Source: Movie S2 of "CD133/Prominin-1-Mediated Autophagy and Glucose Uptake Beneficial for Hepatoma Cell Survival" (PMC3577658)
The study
The authors raise or lower CD133 (Prominin-1, a membrane protein used as a cancer stem cell marker) in human liver cancer cell lines. They test its part in autophagy, glucose uptake, survival and tumour growth, especially when glucose is low.

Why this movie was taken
It follows CD133 and lysosomes together in live LM3 hepatocellular carcinoma cells. Cells were transfected with CD133-GFP (green) for 24 hours, then given Lysotracker (red, labels lysosomes) for 60 min. The medium was then changed to low glucose medium and recording on a Leica confocal inverted microscope began immediately. Yellow or orange means green and red signal overlap. Single merged panel; no untreated control in view. The caption gives one picture every 3 min for 45 min; the file holds about 61 distinct frames, more than that implies, so the time per frame is unsure. No clock is printed. Scale bar 7.5 µm.

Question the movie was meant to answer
Where is CD133-GFP relative to Lysotracker-labelled lysosomes in low glucose medium, and does the position or brightness of either signal change over time?

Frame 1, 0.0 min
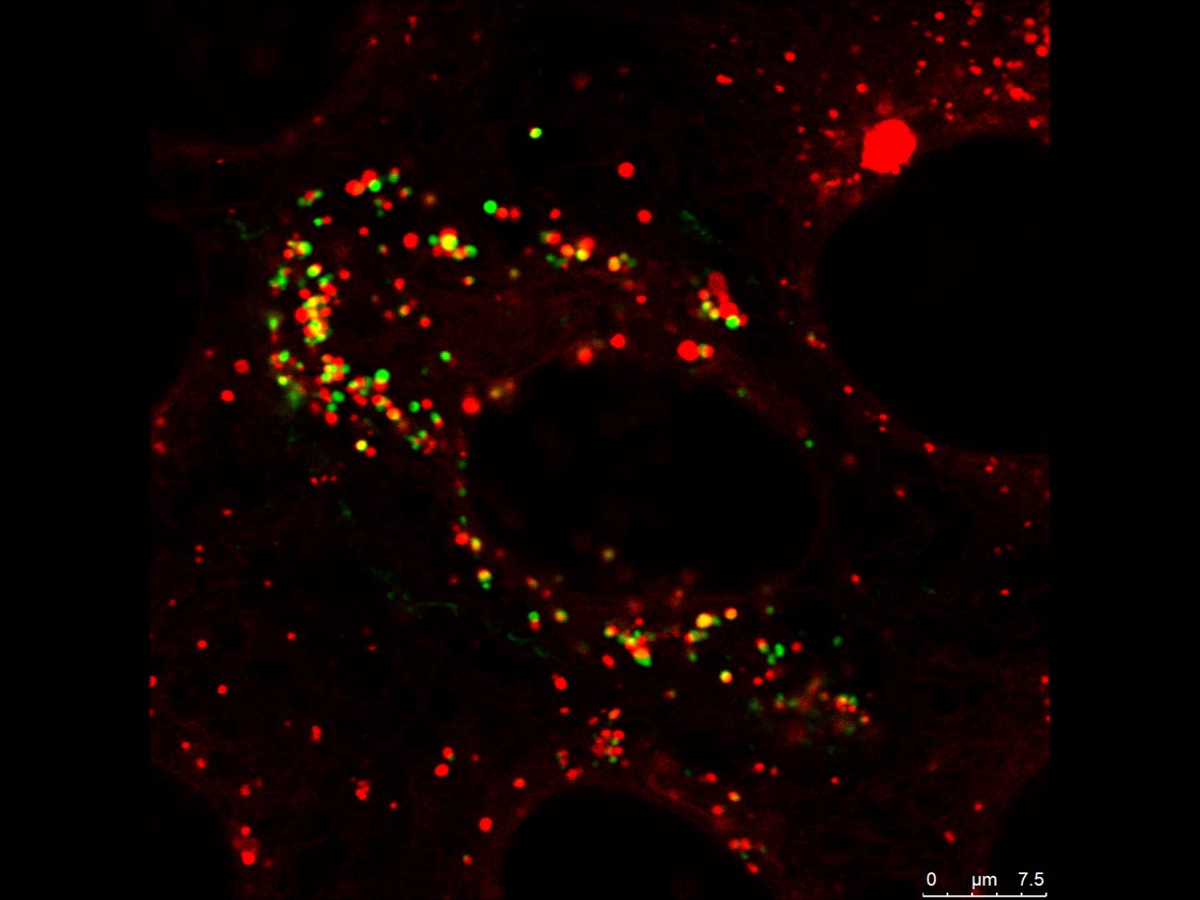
The central LM3 cell already holds most of its visible CD133-GFP in vesicles inside the cytoplasm at the start of low glucose. CD133 is a five-pass membrane protein, known from other work to sit on plasma membrane protrusions and to be taken up into endosomes. In neuroblastoma cells these reach the region around the centrosome and recycle CD133 to the surface (PMC6381095); others may deliver it to lysosomes. Lysotracker is a weak base trapped in acidic compartments, so it reports acidity and marks late endosomes as well as lysosomes. Low glucose is reported to induce autophagy in some cells and to restrain it in others (PMC5954193); the experiment asks whether CD133 moves toward acidic compartments.

CD133 vesicles and lysosomes crowd together in an arc beside the nucleus, probably around the centrosome and Golgi, with a smaller group across the nucleus. Some puncta carry both signals, but many CD133 vesicles only abut a lysosome, suggesting neighbouring or docked compartments; vesicle movement between channel scans could also separate the signals. Faint CD133 strands toward the periphery are probably surface membrane folds. Most neighbouring cells, including one with an acidic body about 3 µm wide, have strongly acidic lysosomes with no CD133-GFP, so the overlap is not Lysotracker spilling into the GFP channel. The neighbour across the nucleus carries a few dim CD133 puncta among its lysosomes, so it probably took up a little plasmid. This overlap is the starting point and cannot yet be credited to low glucose.

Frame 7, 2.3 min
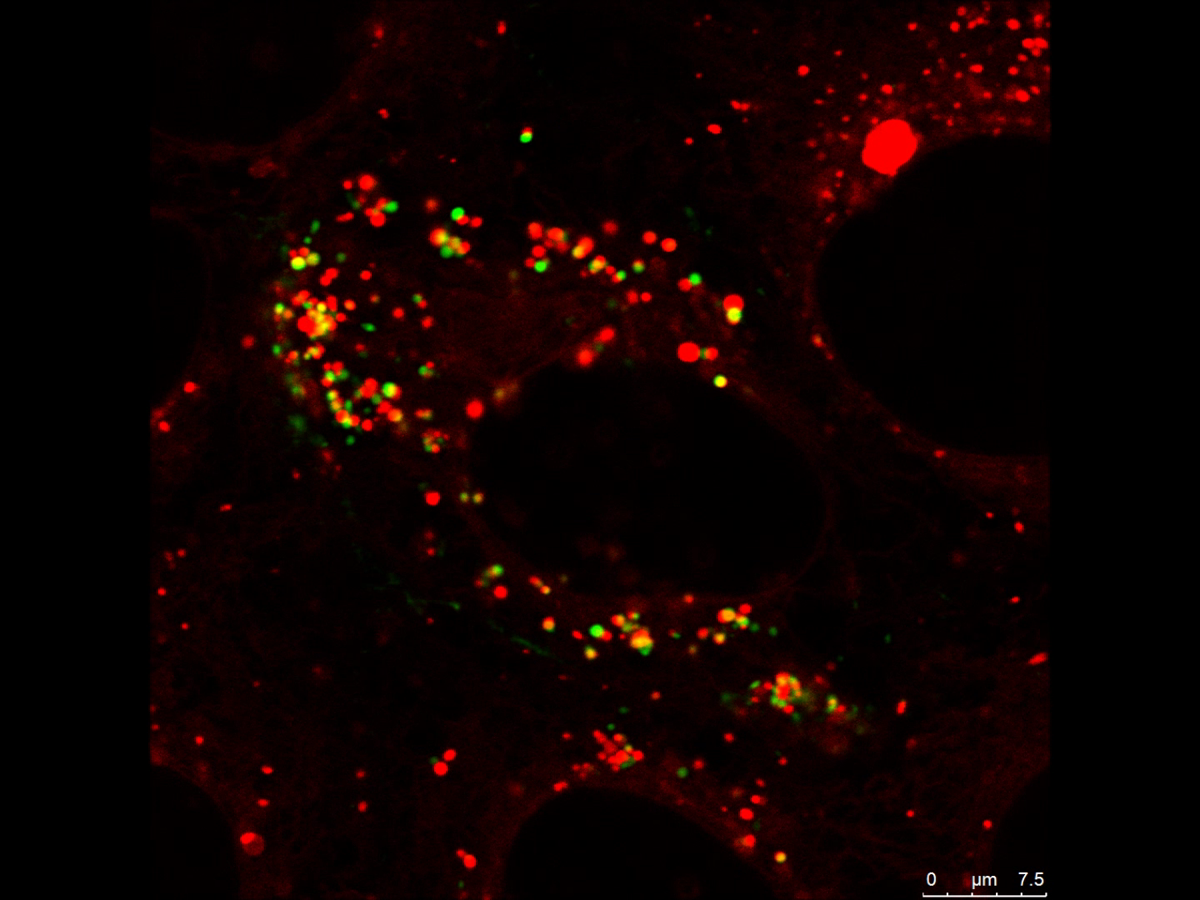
The LM3 cell is reshuffling its CD133 vesicles and lysosomes, but shows no clear net shift of CD133-GFP into acidic compartments. Small puncta in the arc beside the nucleus have changed places, while larger lysosomes at the nuclear edge and the neighbour's big acidic body have barely moved. This fits transport of small organelles along microtubules by dynein and kinesin, probably with larger ones more tethered or slowed by crowding. Lysosomes in cells almost without CD133-GFP also moved, so this motility does not need the transfected protein. The positions changed in one recorded step, so paths and speeds cannot be read.

The isolated double-positive punctum above the arc now shows CD133 and Lysotracker side by side. It may be two docked compartments that turned, or one that moved between channel scans, so a single overlap does not prove fusion. CD133 strands below the nucleus kept their place, consistent with surface folds. Across the nucleus, a loose group looks more compact, by clustering or by coming into focus.

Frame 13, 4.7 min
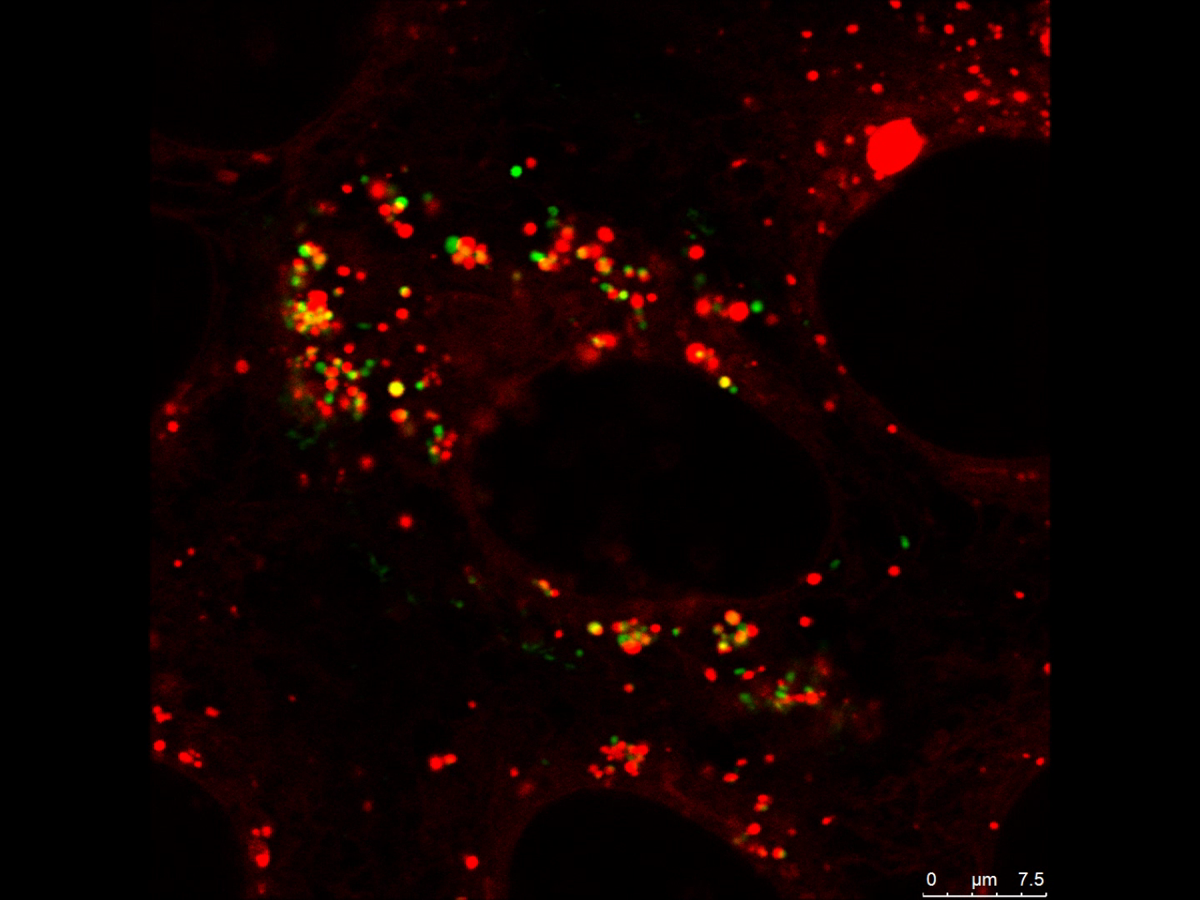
Some CD133 vesicles now coincide with acidic compartments while others separate from them, so contact is dynamic rather than a steady one-way delivery. Below the nucleus, a CD133-rich vesicle that touched a lysosome is now double-positive almost in place. In the arc, a partly overlapping vesicle has probably become the bright double-positive punctum near its former position. Fusion with a lysosome or acidification of the endosome could do this, but so could a lysosome moving above or below it.

The isolated pair above the arc shows the opposite: CD133 and Lysotracker now lie about 1 µm apart and closer to the arc. If these are the same organelles, they were touching, not fused, though movement between channel scans remains possible.

One large lysosome at the nuclear edge has faded from view, probably by leaving the focal plane, so not all large ones are as fixed as I suggested. CD133 strands below the nucleus now look broken into dots, making stable surface folds less certain. No overall gain in overlap is clear, but visible CD133-GFP is already about a third below its starting level while Lysotracker is not lower. That could be quenching, degradation, bleaching or loss from the focal plane.

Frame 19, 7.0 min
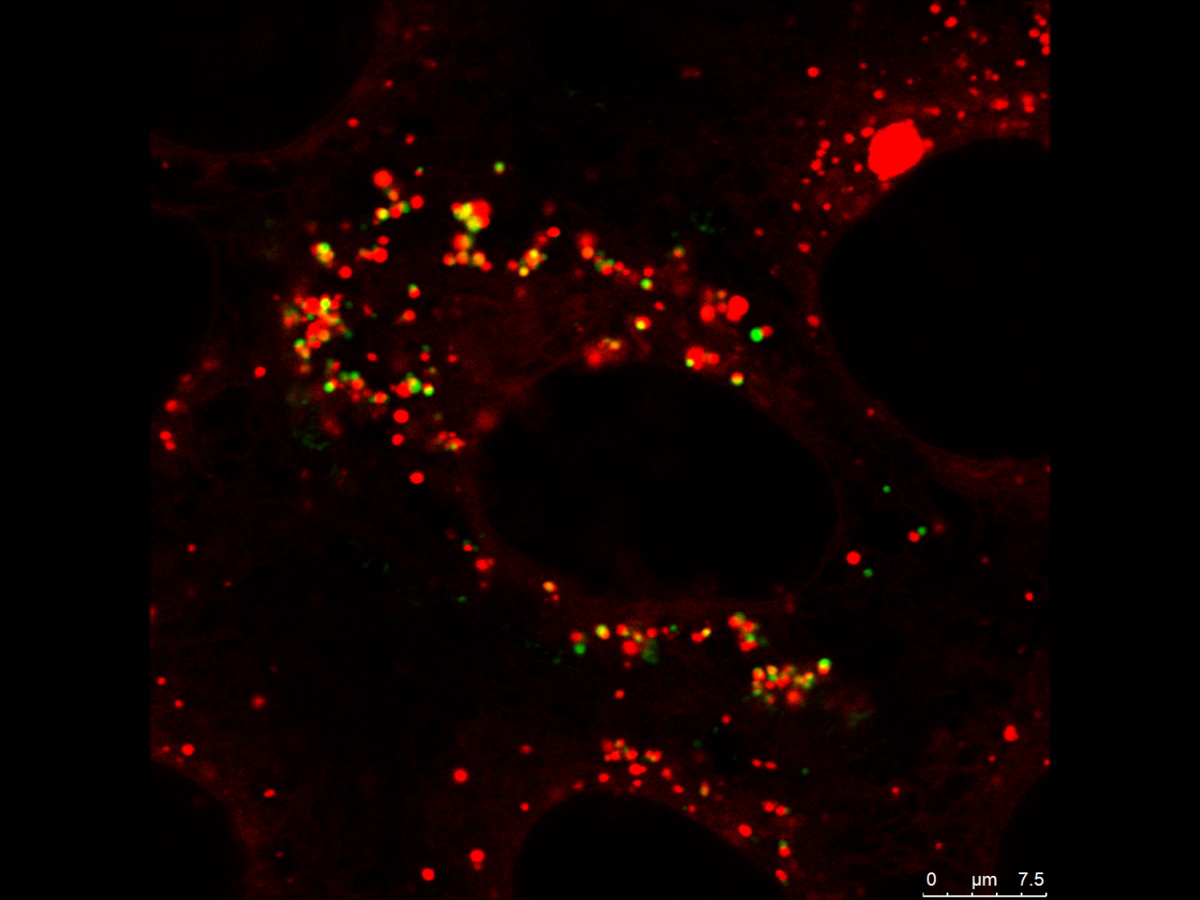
More of the LM3 cell's CD133 vesicles now share or touch acidic compartments, the first hint of a shift toward lysosomes, though one step cannot separate delivery from reshuffling. At the top of the arc, a large CD133 vesicle beside a lysosome cluster has given way to several double-positive puncta packed against lysosomes. Across the nucleus, diffuse CD133 signal has resolved into compact, partly double-positive puncta, through clustering or a small change of focus. Endosomes fusing with lysosomes, or acidifying as they mature, would produce both changes.

The isolated CD133 vesicle above the arc is now dimmer and weakly double-positive, with no separate lysosome beside it. It may have fused or acidified since it appeared separate, if it is the same organelle. Acid quenching of GFP could contribute to the dimming.

Delivery is not uniform: some vesicles still carry CD133 alone, and the bright double-positive punctum in the arc is no longer recognisable, so its overlap cannot be called lasting fusion.

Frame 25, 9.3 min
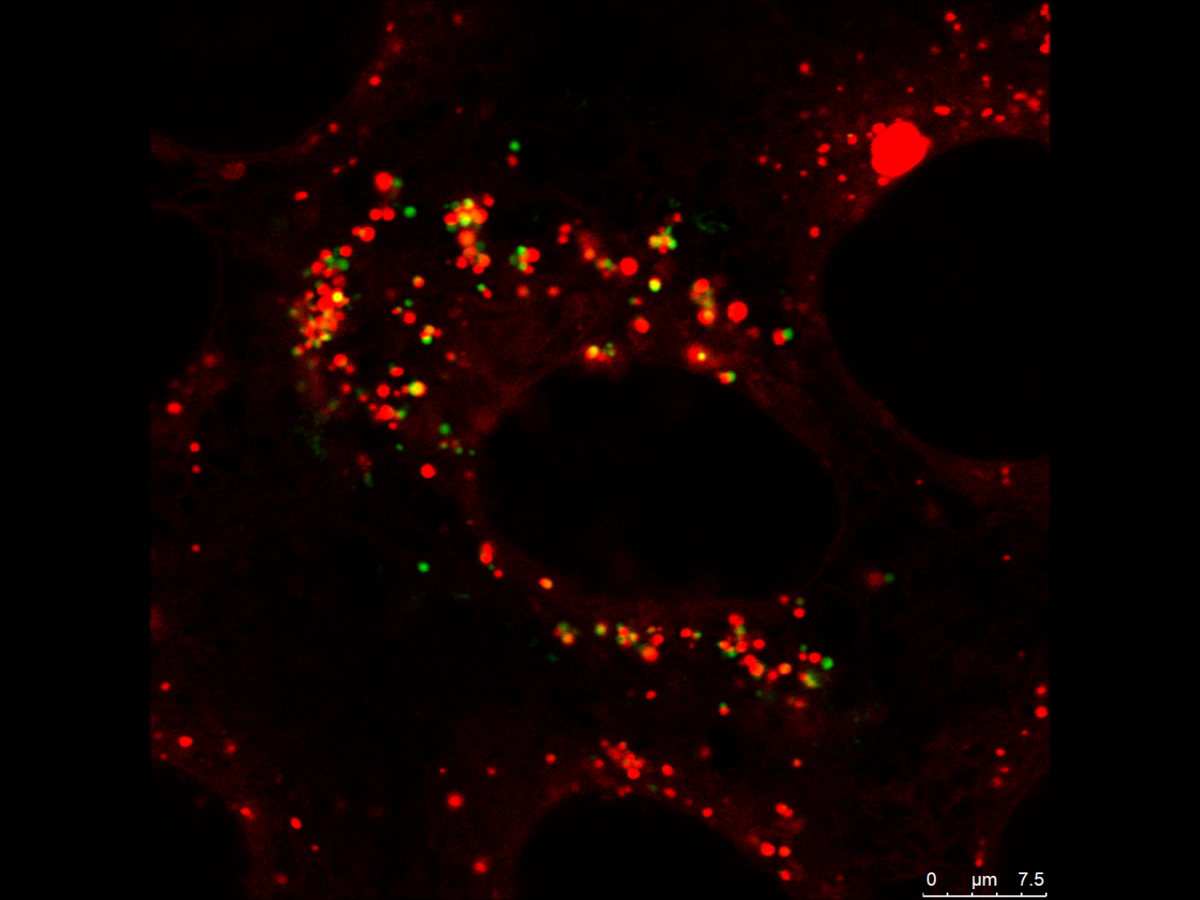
The LM3 cell shows no sustained shift of CD133 into acidic compartments: vesicles gain and lose overlap with lysosomes in the same interval, so last step's hint of delivery is weakened. The isolated vesicle above the arc, if it is the same one, again shows CD133 and Lysotracker side by side. Its earlier overlap was therefore more likely close apposition than the fusion or acid quenching I suggested. Across the nucleus, the compact double-positive group has loosened, and some CD133 vesicles there now sit beside lysosomes.

Elsewhere contact grows: a bright double-positive punctum now lies in the lower arc, where CD133 vesicles had abutted a lysosome, and a mixed cluster has gathered near the arc's far end. These could be fusion, acidification, or organelles stacked in depth.

At the top of the arc, the large lysosome mass has resolved into smaller puncta, probably a cluster loosening or shifting in focus. Continual motor-driven encounters, some brief, would explain this mixture. The steadier change is dimming: visible CD133-GFP has fallen to little more than half its starting level with Lysotracker almost unchanged. Without a normal-glucose comparison, this cannot be called an effect of low glucose.

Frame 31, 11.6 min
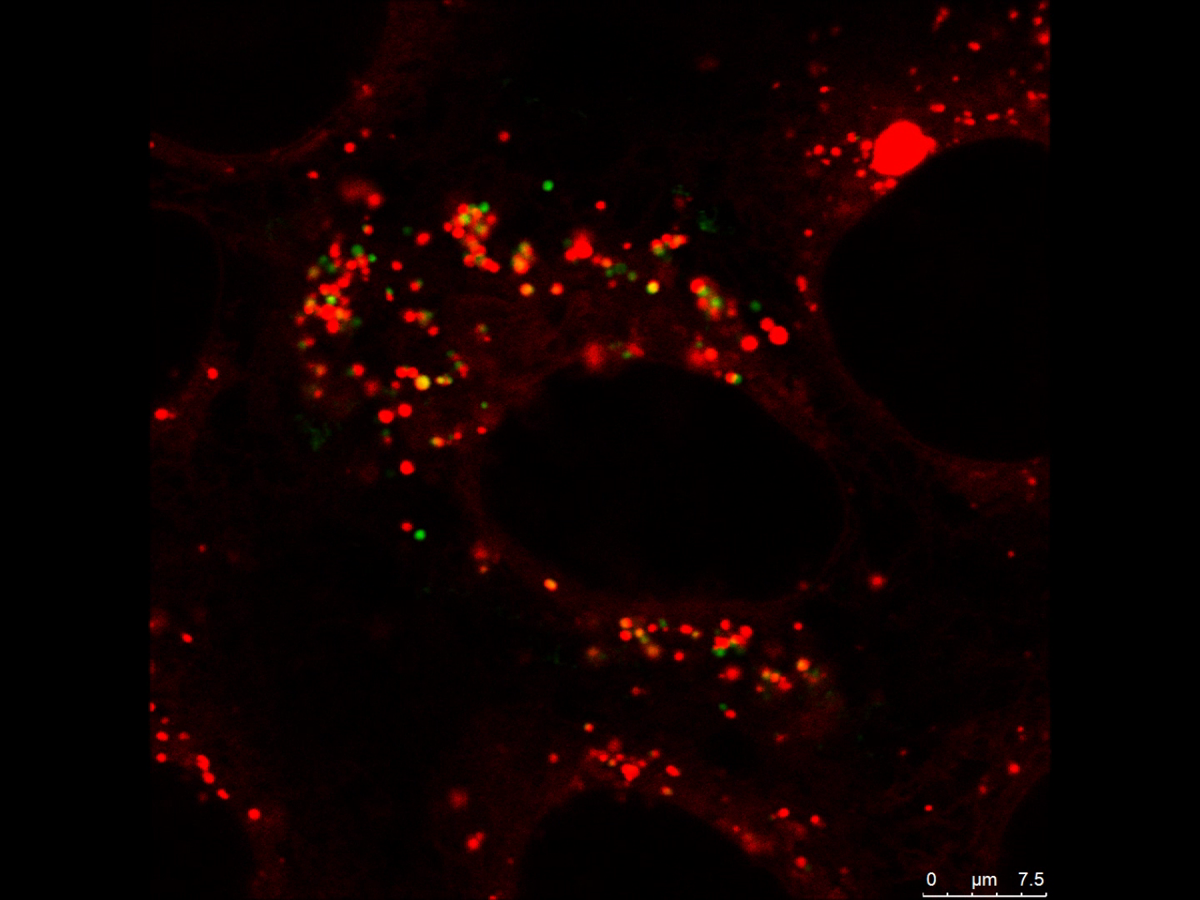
The LM3 cell loses more than a third of its remaining visible CD133-GFP in this one step, the largest single drop so far, while total Lysotracker falls only slightly. Puncta at the nuclear edge have lost most of their CD133 signal, and the group across the nucleus has fewer bright vesicles. Lysosomes at the nuclear edge have blurred, so a shift in depth contributes, but it cannot easily take so much CD133 and so little Lysotracker. Acid quenching, degradation or bleaching must therefore be considered. Across the nucleus, an isolated lysosome that has stayed at the nuclear edge since 7.0 min still carries CD133.

Reversible CD133-lysosome contact continues, but two contacts have lasted. A bright double-positive punctum in the lower arc and a smaller one nearer the arc's top keep both signals at almost the same places, which makes them the better candidates for CD133 inside an acidic compartment, although tight docking could look the same.

The isolated CD133 vesicle above the arc, if it is the same one, now lies several micrometres from the nearest lysosome, strengthening the case that it had touched without fusing. Below the arc, a CD133 vesicle that was alone now has a lysosome close beside it, so encounters form as well as break. The share of CD133 overlapping Lysotracker has not clearly risen.

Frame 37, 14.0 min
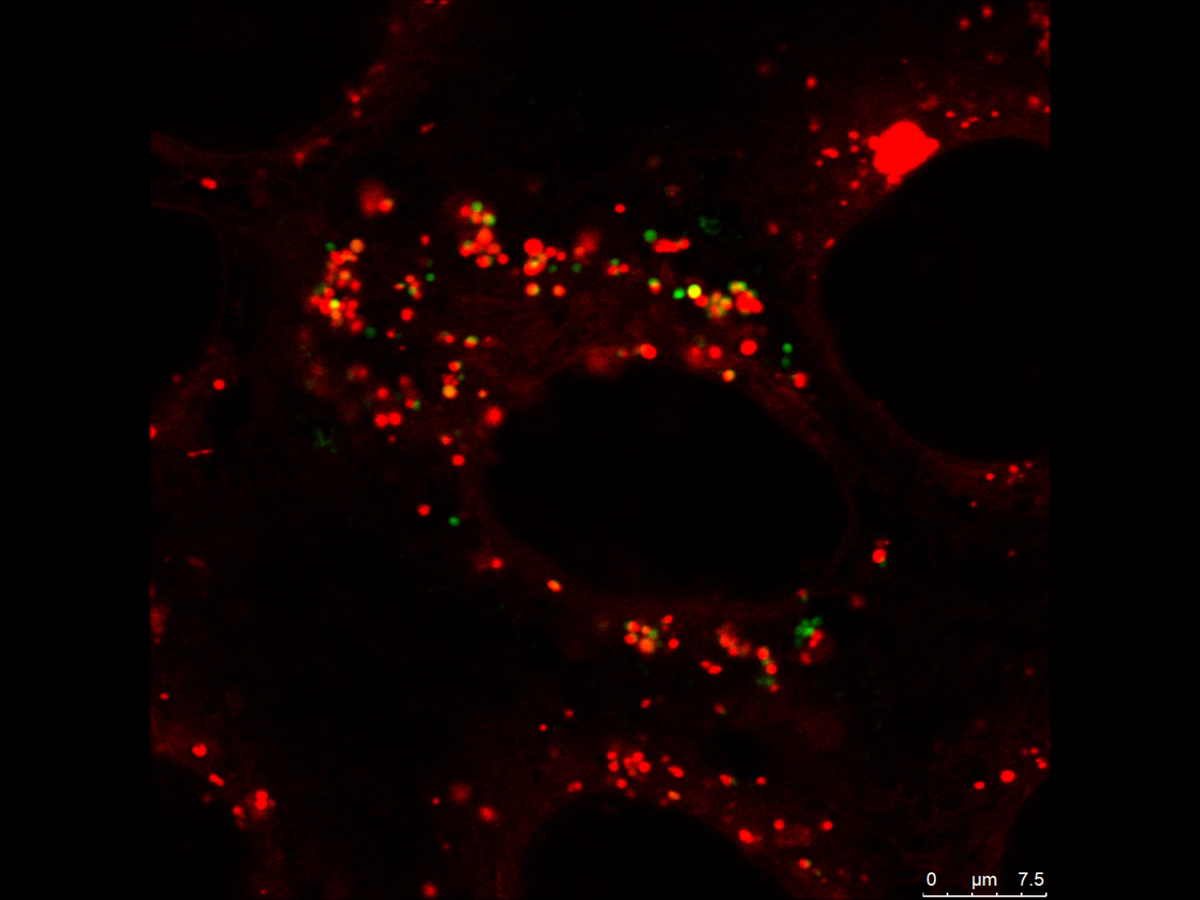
The LM3 cell keeps exchanging CD133-lysosome contacts, and low glucose still produces no clear net delivery. Below the arc, the CD133 vesicle and the lysosome that had come alongside it have both moved toward the nucleus, but their spacing has roughly doubled to about 2 µm, so that encounter probably ended without fusion.

Of the two lasting contacts, the bright lower-arc punctum is no longer recognisable in place. A dimmer double-positive punctum nearby could be the same organelle after moving, so its stability is now uncertain. A small double-positive punctum near the arc's top and another at the nuclear edge have hardly moved, making them better candidates for CD133 inside acidic compartments. A new, very bright double-positive punctum sits beside a CD133-only vesicle, so neighbouring CD133 carriers can differ in acidity or lysosome contact.

Across the nucleus, CD133 vesicles now form a bright cluster touching lysosomes, which fits transport or a depth shift at that site. The cell as a whole has not recovered: visible CD133-GFP holds at about a third of its starting level, so the earlier loss was more than local movement.

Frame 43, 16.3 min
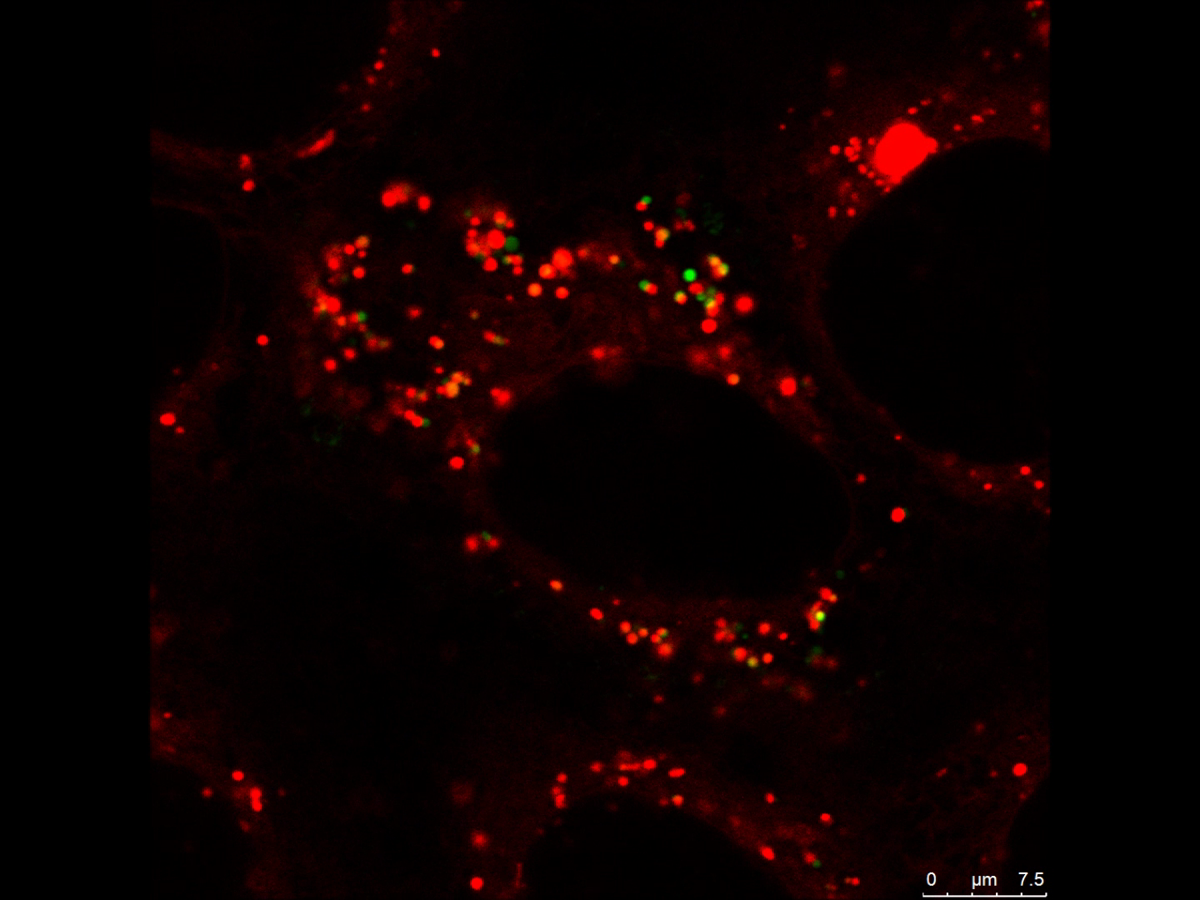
The LM3 cell loses about another third of its visible CD133-GFP while CD133 vesicles and lysosomes stay in continual exchange. Even very strong overlap proves short-lived: the brightest double-positive punctum in the arc is gone, and a bright CD133-only vesicle lies close by. It could be the former CD133-only neighbour after moving, or the same compartment separated from its lysosome or less acidic; one recorded step cannot tell.

Other contacts form. Below the arc, the CD133 vesicle and lysosome that had drawn apart are no longer in place, and a dim CD133 vesicle now sits between two lysosomes nearer the nucleus. If it is the same vesicle, I called that encounter over too early. Across the nucleus, the loose CD133 cluster has given way to one bright double-positive punctum against lysosomes and fainter CD133 nearby, suggesting regrouping, local delivery or a depth change.

The double-positive punctum at the nuclear edge has barely moved, but its CD133-GFP has nearly halved while its Lysotracker is unchanged. The isolated lysosome at the opposite nuclear edge is fading the same way. Quenching or degradation in place, separation, or bleaching could do this. The share of CD133 overlapping Lysotracker has not clearly risen.

